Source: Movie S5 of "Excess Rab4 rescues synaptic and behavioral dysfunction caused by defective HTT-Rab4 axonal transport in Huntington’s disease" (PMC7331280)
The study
The authors image fluorescently tagged proteins in axons of dissected third-instar Drosophila larvae, and also use mouse brain extracts and human neurons derived from stem cells, to ask which vesicles HTT and the small GTPase Rab4 travel on and what happens in Huntington's disease.

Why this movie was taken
It is one of a set of two-colour movies testing pairs of tagged proteins in otherwise normal larvae. Here neurons express Rab4-mRFP (red) and Syt-GFP (green; synaptotagmin, a synaptic vesicle protein). Where red and green overlap, the merge looks yellow. It is a single merged strip along larval axons in the mid-region of the larva; both colours were recorded simultaneously through a beam splitter on a wide-field microscope. 150 frames, about 0.5 s apart, about 75 s by the printed clock. The white scale bar's length is not stated, nor is which end faces the cell bodies. A yellow arrow is drawn in the first frame; its meaning is not explained.

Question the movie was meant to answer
How do the Rab4 and synaptotagmin signals behave over time, and do they move together or separately?

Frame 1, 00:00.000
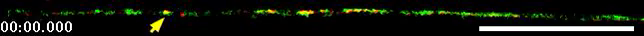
These larval axons are supply lines: cell bodies in the ventral ganglion and brain make synaptic proteins, and kinesins carry them in vesicles along microtubules toward the neuromuscular terminals, while dynein brings material back. Synaptotagmin, the calcium sensor for transmitter release, sits in the membrane of synaptic vesicles and their precursors, so Syt-GFP marks that cargo. Rab4 is a small GTPase best known for fast recycling from early endosomes; in its GTP-bound form it docks on membranes and recruits effectors, which may include links to motors. The experiment asks whether Rab4 rides on synaptotagmin carriers or on a separate population.

At the start, the axons hold synaptotagmin along most of their visible length in uneven patches, probably many carriers too close together to resolve. Rab4 is more restricted, concentrated in scattered puncta and short stretches. Several of these coincide with synaptotagmin, including the arrowed spot and brighter clusters in the middle of the segment, while a Rab4 punctum just beyond the arrowed spot has little synaptotagmin, and many synaptotagmin patches show little Rab4. At the arrowed spot the Rab4-rich part lies along one edge of a broader synaptotagmin patch, so two neighbouring vesicles, or slight channel misalignment, remain possible. Shared position is not yet shared transport; only travelling together would argue strongly for one carrier.

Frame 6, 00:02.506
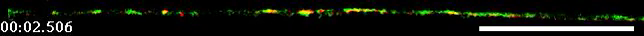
Most of the cargo is paused or held in place, but one mixed carrier is already under way. Beyond the middle clusters, a spot bearing both Rab4 and synaptotagmin moves steadily away from them from the first frames, covering about 6% of the scale bar's length by 2.5 s. That steady path fits motor-driven transport, although crowded synaptotagmin around it makes tandem vesicles hard to exclude. The brighter mixed clusters in the middle keep their positions, as does the Rab4 punctum beyond the arrowed spot, which stays poor in synaptotagmin. Such stationary cargo probably includes carriers whose motors are idle or opposed, and crowded or tethered organelles.

The arrowed punctum holds for about a second, then shifts slightly away from the neighbouring Rab4 punctum. Rab4 and synaptotagmin shift together, leaving a synaptotagmin-only patch behind, so the broader patch seen at the start probably contained at least two carriers, only one of them with Rab4. Because the neighbouring punctum does not move, whole-tissue drift is unlikely. The shift could be a brief motor-driven step or jiggling on a tether, and is too short to count as a run.

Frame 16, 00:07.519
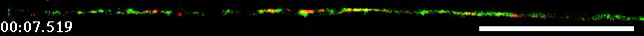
The arrowed carrier has probably switched from hesitating to motor-driven movement. From 2.5 to about 5 s it only creeps, then steps clearly between about 6 and 7 s, in the same direction as its earlier shift. Rab4 and synaptotagmin advance together, while the neighbouring Rab4 punctum drifts only slightly and the middle clusters stay put. This shared displacement supports one carrier bearing both proteins, and makes the earlier shift look more like the start of transport than tethered jiggling.

As it steps, the carrier stretches out, and by 7.5 s two Rab4 spots lie in line, the leading one with little synaptotagmin. They could be two carriers separating, a tubule being pulled out, or a second vesicle arriving, so lasting co-transport is not yet shown.

Beyond the middle clusters, the mixed carrier keeps moving the opposite way, Rab4 and synaptotagmin together, until about 5 s. It then hesitates among crowded synaptotagmin until about 7 s, perhaps held up by neighbouring cargo or by a lapse of its motors. With the arrowed carrier, this already shows mixed cargo moving in both directions.

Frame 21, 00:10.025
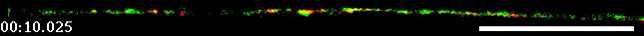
The arrowed carrier has stopped again, so its motion so far looks like a short step between pauses. The two Rab4 spots seen in line at 7.5 s hold their positions through 10.0 s without steadily separating. That weakens the idea of two carriers pulling apart, but a stalled tubule or two vesicles lodged side by side remain possible. The spot nearer the neighbouring Rab4 punctum overlaps synaptotagmin almost throughout, with a brief dip at 9.0 s, so it probably bears both proteins.

Elsewhere traffic is active. The mixed carrier beyond the middle clusters resumes after about 7 s and continues away from them, its pause over. From about 8 s a second mixed carrier leaves the edge of those clusters and follows in the same direction. In the sparse stretch between the Rab4 punctum and the middle clusters, a small synaptotagmin spot with little Rab4 runs steadily toward the clusters, so synaptotagmin can also travel largely without Rab4.

The Rab4 punctum remains poor in synaptotagmin and moves at most slightly toward the middle clusters, which stay in place.

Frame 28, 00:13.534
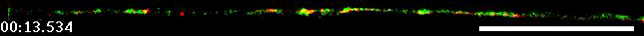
Carriers bearing both Rab4 and synaptotagmin now move in opposite directions, the clearest sign so far that the proteins can travel together. The second mixed carrier, already moving away from the middle clusters, advances frame after frame with both signals in step until it reaches a stationary synaptotagmin-rich patch at about 13 s, where it slows and can no longer be cleanly separated. Farther on, the first mixed carrier closes on a stationary Rab4-rich site. The small synaptotagmin spot crossing the sparse stretch reaches the edge of the middle clusters by about 11.5 s.

The arrowed carrier resumes its original direction between 10.5 and 12.0 s, then stops against another synaptotagmin patch. Its two Rab4 spots close into one, which fits a tubule retracting or two vesicles bunching, and weakens separation further.

Since axonal microtubules generally point plus-end out, kinesin probably drives one direction and dynein the other, but which is which is unknown. Carriers slow or stop at sites already rich in cargo, perhaps because crowding obstructs them. The synaptotagmin-poor Rab4 punctum and middle clusters stay put.

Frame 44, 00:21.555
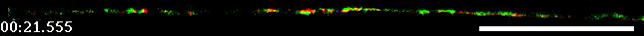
Two carriers emerge from the synaptotagmin-rich patch beyond the middle clusters and draw apart, so cargo is slowed there rather than blocked. Rab4 moves across the patch from about 13.5 to 16 s, emerges by 17.5 s and continues in the same direction, keeping some weaker synaptotagmin. A brighter synaptotagmin spot with little Rab4 runs just ahead, and the distance between them roughly doubles between 17 and 21 s. Most of the patch stays behind. The mixed carrier may have been two vesicles in tandem, may have shed a synaptotagmin-rich part, or may have been joined by a vesicle leaving the patch. The shared movement before the patch therefore does not prove one vesicle, although the Rab4 carrier probably still bears some of both proteins.

The synaptotagmin-poor Rab4 punctum now creeps steadily toward the middle clusters, more slowly than the Rab4 carrier beyond them. Since those clusters hold still, tissue drift is unlikely; weak motor engagement or drag could explain the pace. Synaptotagmin appears beside it late on, but without sustained overlap. The arrowed carrier remains paused.

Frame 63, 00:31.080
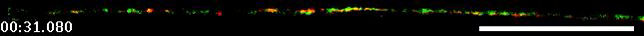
The synaptotagmin-poor Rab4 punctum has switched from creeping to running, the best evidence so far that some Rab4 travels largely without synaptotagmin. It jiggles in place until about 26 s, then advances toward the middle clusters through 31 s. Some synaptotagmin overlaps it early, but little accompanies the run, so a weakly labelled pool remains possible. Its motors have probably engaged more fully, or an obstacle or tether has given way.

Beyond the middle clusters, the Rab4 carrier and the brighter synaptotagmin spot ahead of it keep moving the same way and drift further apart. Farther along, a mixed spot moves outward from about 23 s, turns at about 26 s and heads back until 31 s. Rab4 and synaptotagmin stay together through the reversal, strong support for a shared carrier whose opposing motors take turns.

The arrowed carrier holds against its synaptotagmin patch until about 28–29 s, then edges toward the middle clusters, opposite to its earlier steps. The patch stays behind while the carrier keeps its synaptotagmin. Mixed signal also appears behind that patch from about 29.5 s, perhaps new traffic, though its direction is unclear.

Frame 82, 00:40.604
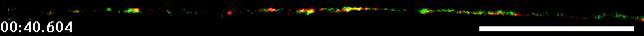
The arrowed carrier has reversed again, so its motors seem to alternate rather than commit to one direction. It waits until about 32.5 s, edges back toward the synaptotagmin patch by 34 s, hesitates, then covers the rest between about 36 and 37.5 s and stops against the patch. Rab4 and synaptotagmin return together, supporting a shared carrier, although synaptotagmin from the patch soon overlaps it. Its departure around 28–29 s was therefore a brief excursion. A tug-of-war between kinesin and dynein could explain this; so could a tether or membrane tubule linking it to the patch, although the stepwise return does not look like simple recoil.

The synaptotagmin-poor Rab4 punctum has dropped from a run to slow, biased movement: it pauses from about 31.5 to 35 s, with a small backward wobble, then creeps on toward the stationary middle clusters at roughly a fifth of its earlier pace. A small synaptotagmin spot comes up from behind, overlaps it at about 34–36 s, then passes it and runs ahead toward the clusters. The two therefore use the same stretch of nerve at different speeds, good evidence for separate carriers here.

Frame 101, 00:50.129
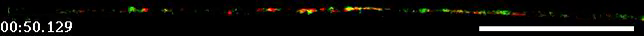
The arrowed carrier leaves its synaptotagmin patch again with both proteins aboard. Rab4 starts toward the middle clusters at about 45 s and is still edging that way at 50 s. A weaker, fluctuating synaptotagmin signal moves with it on the side nearest the patch, while most synaptotagmin stays in the patch. A single frame can make the carrier look almost Rab4-only, but the shared path supports one carrier or two closely linked vesicles.

A small synaptotagmin spot with little Rab4 approaches from behind, slowly until about 43.5 s and then faster, and merges with the patch by 47–48 s. The carrier is already leaving before that contact, which argues against a push. Far behind, a Rab4-rich spot sets off in the same direction from about 45 s.

Beyond the middle clusters, a mixed spot moves back toward them from about 41 to 48 s with Rab4 and synaptotagmin in step, while a synaptotagmin-rich spot moves the other way. Mixed cargo thus travels in both directions.

The neighbouring Rab4 punctum creeps toward the stationary middle clusters until about 45 s, then drifts back, ending with almost no net progress.

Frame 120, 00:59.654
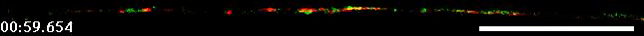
The arrowed carrier makes a second out-and-back trip, as it did between about 28 and 37 s. It moves from the synaptotagmin patch toward the middle clusters until about 56.5 s, drawing out into two Rab4 spots, then from about 58 s returns much faster and is still closing on the patch at 59.7 s. Synaptotagmin stays with the leading Rab4 spot both out and back, so this is shared transport. The quick return could be recoil of a stretched tether or membrane tubule, or the opposing motor taking over.

A small synaptotagmin spot makes the contrast. It appears beside the patch at about 55.5 s, probably reaches the trailing Rab4 spot by 57 s, slides past the carrier, and continues toward the middle clusters with little Rab4 as the carrier turns back. The reversal coincides with this passage, but nothing shows that one caused the other.

The neighbouring Rab4 punctum drifts away from the stationary middle clusters by 55 s and returns by 59.7 s, opposite to the carrier, so tissue drift cannot explain both. Behind the patch, a Rab4-rich spot runs forward from 50 to 55 s, dims, and probably reaches Rab4 already at the patch's rear edge by about 60 s.

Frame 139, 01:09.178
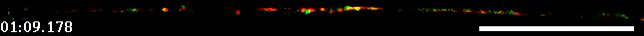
The arrowed carrier has probably switched to a directed, motor-driven run. It finishes retreating into the synaptotagmin patch by 61 s, pauses there, then leaves toward the middle clusters from about 63.5 s. It is clear of the patch by 66 s and still advancing at 69 s, farther out than on either earlier trip. It remains traceable through the overlap, because a separate Rab4 spot stays at the rear edge of the patch while it leaves from the front. Synaptotagmin rides at its trailing side while most stays in the patch, so this carrier probably bears some of both proteins. The longer, faster departure across a widening gap weakens the tether idea, though a thin membrane tubule could be invisible.

Synaptotagmin also moves largely without Rab4. The faint spot that passed the carrier goes on ahead of it and reaches a Rab4 punctum by about 69 s. Beyond the middle clusters another moves away from them, slows at a synaptotagmin patch at 64–66 s, then passes beyond it.

The neighbouring Rab4 punctum holds until about 67.7 s, then steps toward the stationary middle clusters with little synaptotagmin. Shared and separate transport therefore coexist here.

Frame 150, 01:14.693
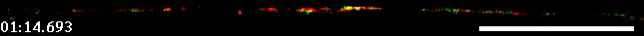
Synaptotagmin cargo keeps moving while the arrowed carrier stalls, so the carrier's run has ended. The carrier slows by about 71 s and then holds, close to where it began the movie, perhaps because its motors disengaged or are opposed. It keeps some overlapping synaptotagmin, but the amount fluctuates and is weak at the end.

Just ahead, the small synaptotagmin spot that had been leading the carrier slides along the side of a Rab4 punctum and is clear of it by about 72 s. It continues toward the middle clusters until it is barely visible at 74.7 s, while the Rab4 stays put. The two were therefore probably passing neighbours rather than one carrier. Far behind the patch, another synaptotagmin-rich spot advances faster in the same direction from about 72 s; weak Rab4 on it cannot be excluded.

The main middle clusters remain parked. Over the whole movie, Rab4 and synaptotagmin sometimes travel together, but each also moves largely without the other, so the fluorescence fits partly overlapping carrier populations.

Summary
Larval axons carry synaptic cargo on microtubules, with kinesin and dynein pulling in opposite directions. Here much Rab4 and synaptotagmin stays parked, notably in the mixed middle clusters, while individual carriers move in both directions.

The arrowed mixed carrier steps away from its Rab4-rich neighbour at 6–7 s and again at 10.5–12 s, then stops against a synaptotagmin patch. It makes out-and-back trips at about 28–37.5 s and 45–61 s, then leaves from 63.5 s and stalls near 71 s, close to its starting position. Synaptotagmin follows its Rab4 through these moves.

Beyond the middle clusters, one mixed carrier moves away from them at 0–14 s and a second follows from 8 s. After a synaptotagmin patch, a synaptotagmin-rich spot draws ahead of the second carrier's Rab4. Other mixed carriers reverse at 26 s and return toward the clusters at 41–48 s. The synaptotagmin-poor Rab4 punctum runs at 26–31 s, then creeps, with pauses and reversals. Small synaptotagmin spots move largely without Rab4 throughout. Over the movie the synaptotagmin signal falls by about three quarters and Rab4 by only about 15%, probably mostly bleaching of Syt-GFP.

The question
The movie answers partly: Rab4 and synaptotagmin move both together and separately. Shared movement is best supported by the arrowed carrier, whose two signals stay together through several reversals, and by the mixed carriers beyond the clusters at 0–5, 8.5–13, 23–31 and 41–48 s. Separate movement is supported by the Rab4 punctum at 26–31 s, the synaptotagmin spot that overtakes it at about 36 s, and the one that passes the arrowed carrier near 59 s.

Stationary overlap does not prove a shared vesicle. Wide-field blur could merge neighbours, and tandem vesicles could mimic one carrier, as the pair separating after 17 s warns. Fading Syt-GFP makes late Rab4-only signals less certain, and a weak partner signal on small dim spots can be neither excluded nor trusted, given possible bleed-through and compression. One strip cannot give the proportion that co-travels, and the direction of the cell bodies is unknown.

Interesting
1. The arrowed carrier repeatedly leaves and returns to one synaptotagmin patch. The fast second return suggests recoil of a tether, but the stepwise first return and the longer third departure fit alternating motors better. The trips are fairly certain; the mechanism is not. A membrane label with super-resolution imaging, plus partial loss of kinesin or dynein, could separate these.

2. Synaptotagmin-rich patches may slow passing cargo: the mixed carrier lingers in one at 13–17.5 s, and the arrowed carrier stops at another. Crowding could cause this, as could microtubule ends, where synaptic vesicle precursors pause in C. elegans axons (PMC7873188). Confidence is moderate to low. Bleaching a patch and tracking new arrivals, with microtubule ends labelled, would test it.

3. The Rab4 punctum switches between pausing, creeping, brief reversals and one clear run, yet gains net distance. In other larval axons Rab4 vesicles also run both ways, with slower and faster segments (PMC13070254), so changing motor engagement is plausible; it could also be a larger endosome. The net advance is fairly certain; its identity is not. Endosomal markers, GTP-locked or GDP-locked Rab4, and tracking after motor reduction could test this.

